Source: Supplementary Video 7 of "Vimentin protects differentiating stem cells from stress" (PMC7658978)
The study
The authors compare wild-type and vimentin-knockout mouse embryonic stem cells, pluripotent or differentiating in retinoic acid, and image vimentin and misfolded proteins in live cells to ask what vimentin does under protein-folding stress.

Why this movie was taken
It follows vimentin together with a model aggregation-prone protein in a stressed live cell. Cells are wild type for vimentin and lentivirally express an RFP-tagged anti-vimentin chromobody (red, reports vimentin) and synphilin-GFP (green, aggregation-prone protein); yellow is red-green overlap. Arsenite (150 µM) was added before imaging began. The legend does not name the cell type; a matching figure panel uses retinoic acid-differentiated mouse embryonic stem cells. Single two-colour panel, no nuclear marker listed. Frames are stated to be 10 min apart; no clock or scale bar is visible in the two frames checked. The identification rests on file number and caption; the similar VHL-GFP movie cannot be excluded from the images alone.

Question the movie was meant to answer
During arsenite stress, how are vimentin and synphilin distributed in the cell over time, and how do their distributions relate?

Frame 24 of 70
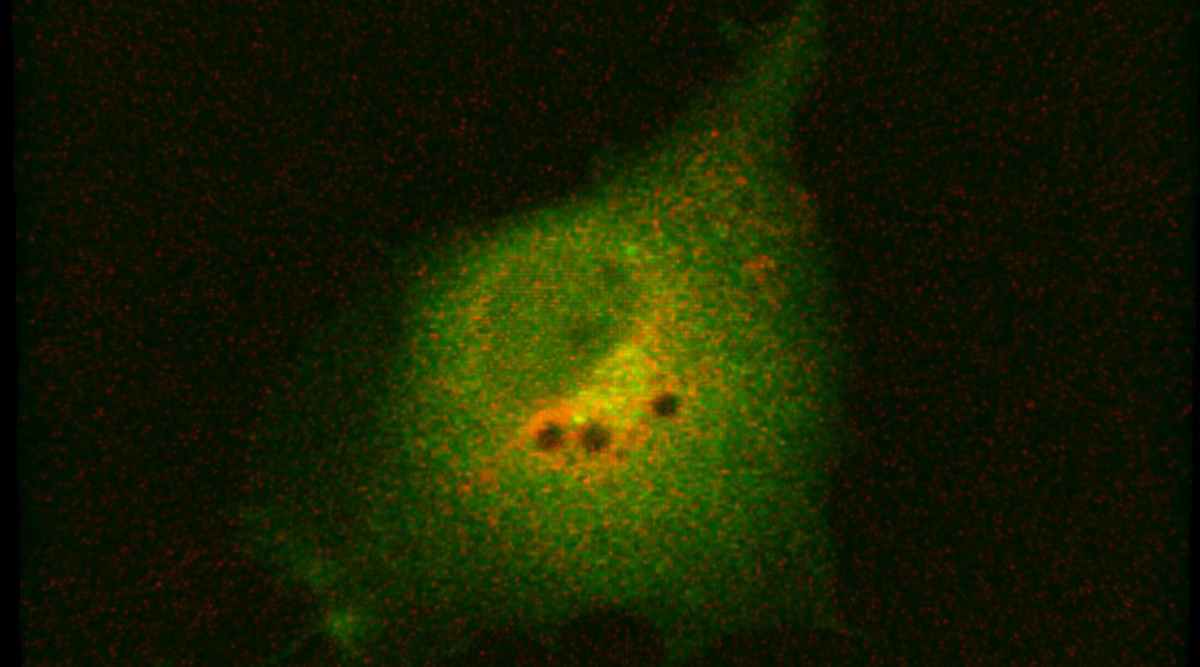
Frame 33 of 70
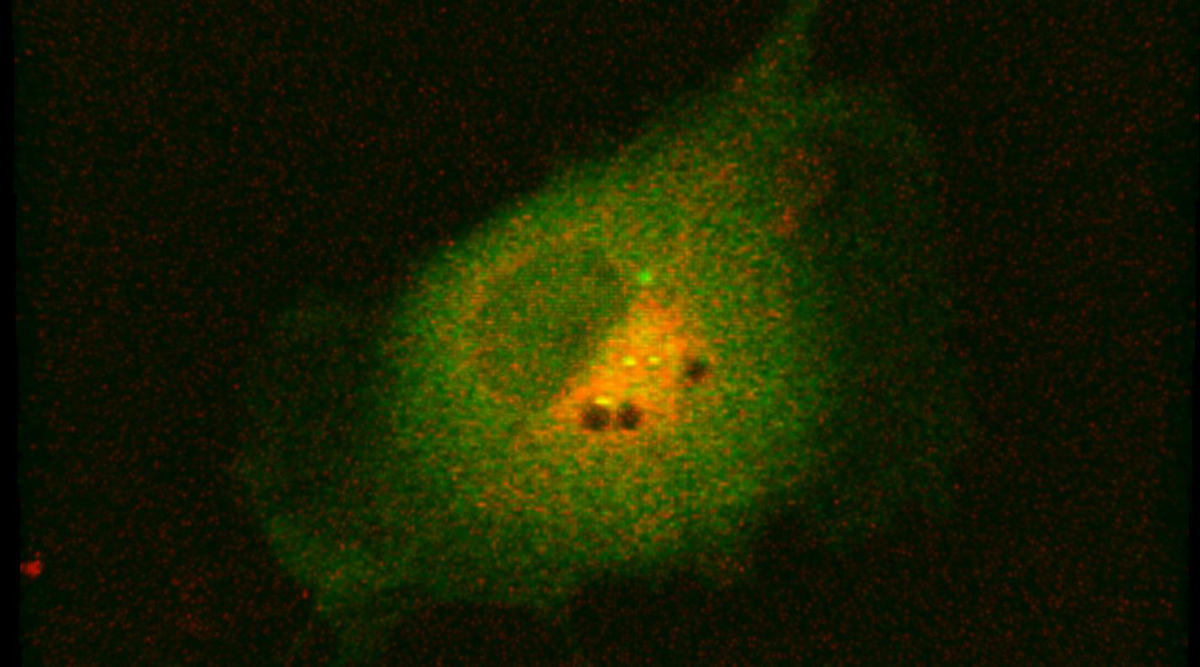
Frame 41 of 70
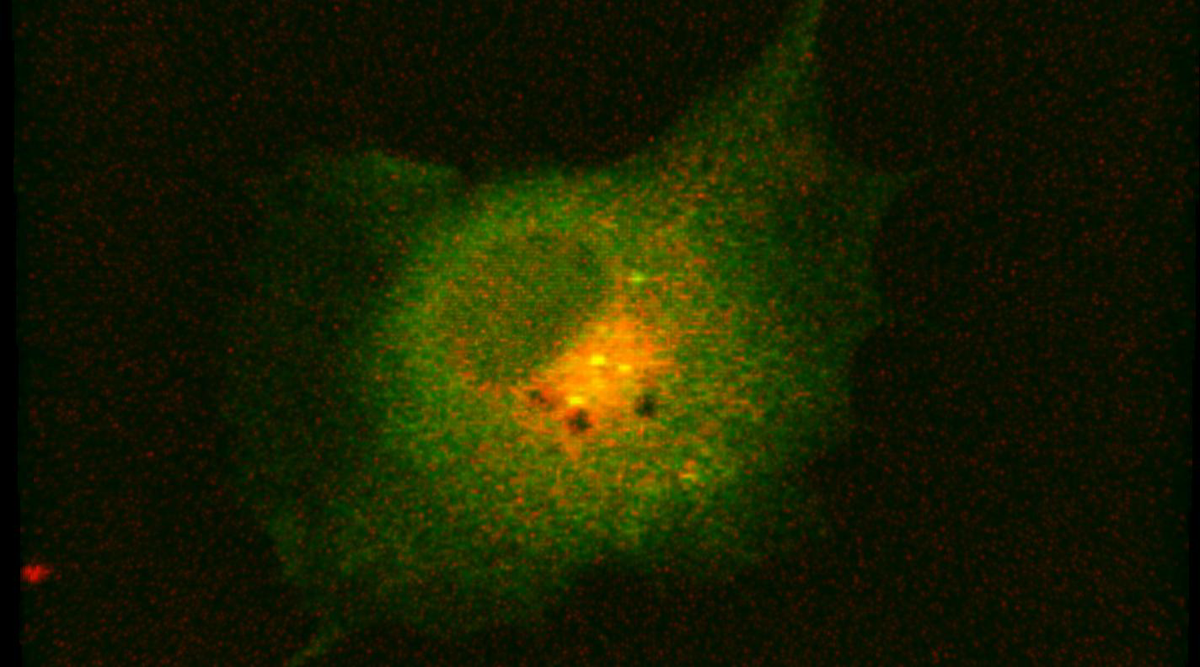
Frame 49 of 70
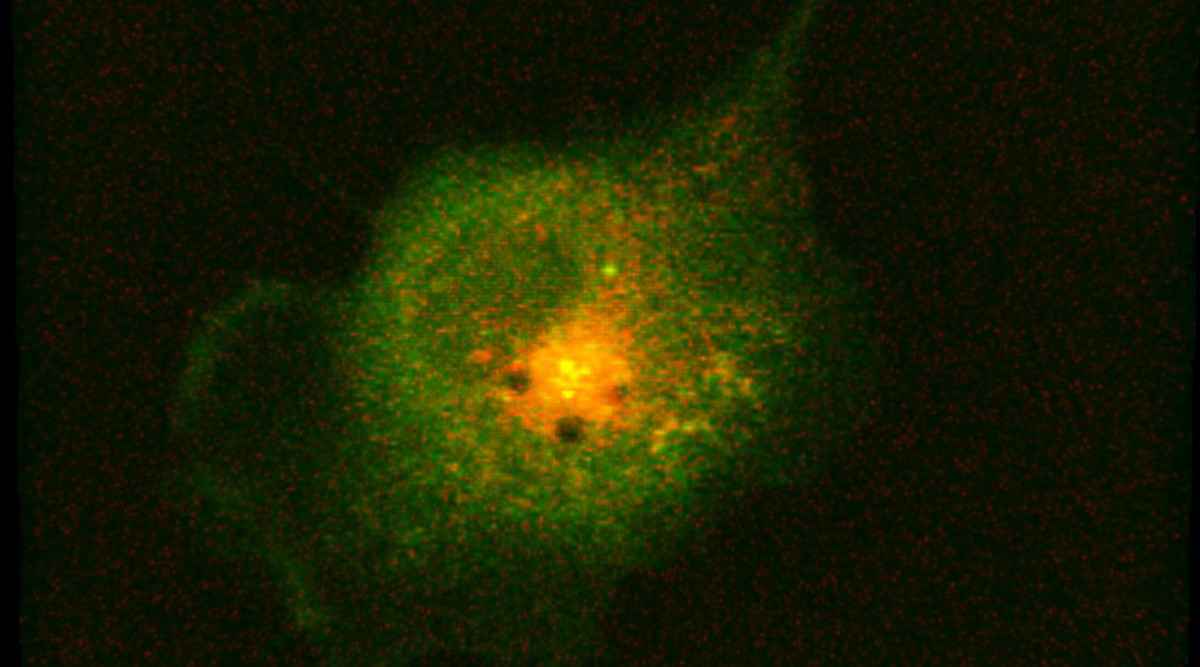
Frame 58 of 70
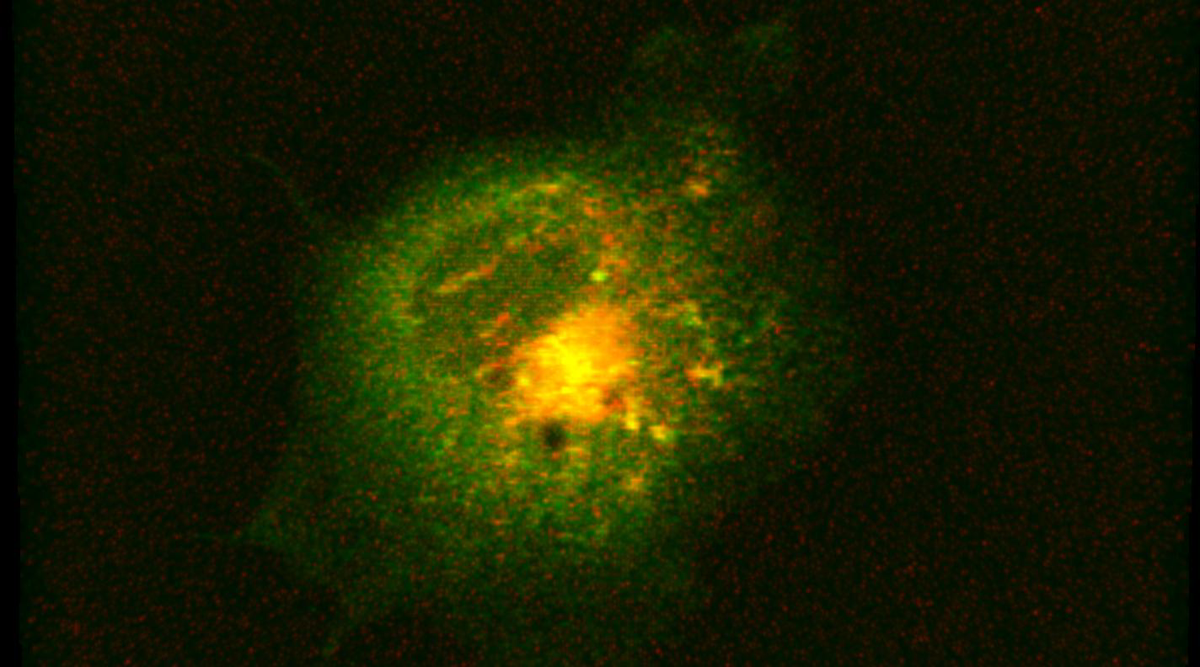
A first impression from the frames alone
Vimentin compacts hours before most synphilin accumulates inside it. Vimentin forms a dense mass by about frame 33, when synphilin there is haze plus three small foci. Strong synphilin enrichment of the whole mass comes only around frames 56-64, while the vimentin mass changes little in extent. This order suggests a vimentin scaffold or depot made first and loaded later, rather than a cage built around a finished aggregate. In other cells vimentin is known to surround aggresomes, and the order matters for whether it helps capture or only responds. One cell cannot show cause, and late saturation limits the comparison.

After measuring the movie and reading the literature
Vimentin gathers before synphilin, by minutes not hours
In one arsenite-stressed cell the structural protein vimentin gathers beside the nucleus about 10-14 movie frames before a clump-prone test protein builds up there, but the paper's own figure of this cell implies that gap is roughly 10-14 minutes, not hours, and two other test proteins in the paper's movies did not show the same sequence.

What could not be tested comes first: there is one synphilin-arsenite cell, no unsaturated recording, no matched knockout under arsenite and no single-label control. Cause is therefore untested.

Arsenite-stressed cells pull vimentin filaments into a clump beside the nucleus, where misfolded proteins can collect. The finding says vimentin compacts there hours before synphilin arrives, suggesting a depot made first and filled later.

The order is seen in 1 of 1 such cell. Vimentin enrichment starts rising around frames 12-22 and is 20% above baseline by frame 32. Synphilin stays flat to about frame 31 and reaches +20% at frame 42. The lag at equal fractional rise is 10-14 frames. Evidence against a clean sequence: in a second measure, the fast vimentin phase (hinge 30) overlaps synphilin onset (33); the measuring spot followed vimentin; synphilin was 1.6-fold enriched there from the start; and one focus is detectable by frames 21-24.

Bleed-through is unlikely. A very bright red body gives about 0.1 green per red. Red structures outside the mass have ratios up to 0.12 through frame 42 and 0.19-0.48 from frame 46, though noise may depress the early values.

Two parts of the finding fail. Vimentin's later stability cannot be measured, because 36% of core red pixels are clipped by frame 40 and 95% by 58, while less clipped measures grow. Synphilin also does not wait until frame 56; it rises from about frame 32.

The time scale is the main correction. Figure 2b shows this cell labelled 0-50 minutes, and its panels match roughly frames 10, 22, 31, 41, 49 and 60: about one minute per frame. The movie legend says ten; Methods do not say. If the figure is right, the lag is about 10-14 minutes.

The sequence repeats in 0 of 2 testable movies. AgDD aggregates precede the vimentin mass, although no arsenite is listed. VHL does not fill the vimentin mass before the cell collapses. Three other movies cannot test it: EB3, unstressed synphilin and knockout.

The best reading is vimentin retraction followed shortly by synphilin accumulation on vimentin-rich structures in this cell. Recruitment and parallel response are equally plausible. The source paper already proposes recruitment into a retracted mesh and prints the order in Fig. 2b without measuring it. What remains is a small kinetic detail from one cell and a timing inconsistency.

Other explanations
1. Parallel responses with different kinetics converging on the same zone (40%). For: fast red phase and green onset overlap in the share measure; vimentin compacts in Movie 8 without VHL filling. Against: green also decorates red structures away from the core. One cell cannot separate it from recruitment.
2. Depot made first and filled later, the finding's reading (15%). For: 10-14 frame lag. Against: early foci, early enrichment, green loading outside the mass at the same late time, no repeat in Movies 8 and 9.
3. Aggregate seeds first, vimentin around them (15%). For: a focus detectable by frames 21-24; Movie 9. Against: red begins rising at about 12-22 and foci sit inside a mesh rather than being enclosed.
4. Measurement limits (20-35% that they explain a material part of the lag; can overlap with others): red-centred ROI, diffuse GFP diluting fractional rise, falling total green.
5. Chromobody binding or expression change rather than compaction (10%): total red stays about 8.7-11.2 units, but red is clipped late.
6. Red-to-green bleed-through: unlikely as the main cause; no single-label control exists.
7. Cell rounding: area falls 27%; would raise both channels and does not alone give a lag.

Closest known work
Nearest opened: PMC7658978 (source), same cell in Fig. 2b and the recruitment-to-retracted-mesh model. Left as new: only the measured 10-14 frame lag in one cell and the timing inconsistency.
PMC10868785 (opened, passages): loss of SRRD disrupts intermediate filaments, nearly abolishes vimentin cages and reduces aggresomes; no live order in the passages read.
PMC6322900 (opened, searched for vimentin and cage): no relevant passage returned.
PMC10505911 (opened, passages): abstract says perinuclear vimentin anchors ER and endolysosomes under proteotoxic stress; no arrival order found.
Abstract openings only: PMC5144149, PMC4504077, PMC5556083, PMC11227016, PMC2576168 (aggresomes and vimentin cages or cytoskeletal rearrangement); PMC3376126 (drug-induced perinuclear vimentin aggregate).
Not available: PMC2175217 (original aggresome paper), PMC4050583 (id recalled, identity unverified). An earlier report of the order there cannot be excluded.

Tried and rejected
Vimentin half-rise time and late extent: not measurable because red clips from about frame 34-40. Half-maximum areas: shape- and clipping-dependent. Hinges including clipped red (to frame 70): unreliable. Core tracking in frames 1-15 jumps along the red streak. First Movie 8 pass jumped to another location before about frame 90 in the second tracking; only later values used. Matched-red bins are confounded by falling cytosolic green, and they do not show a simple rise. Not run or not possible: green-centred ROI, unsaturated recordings, single-label bleed-through control, more synphilin-arsenite cells, knockout cells under arsenite.

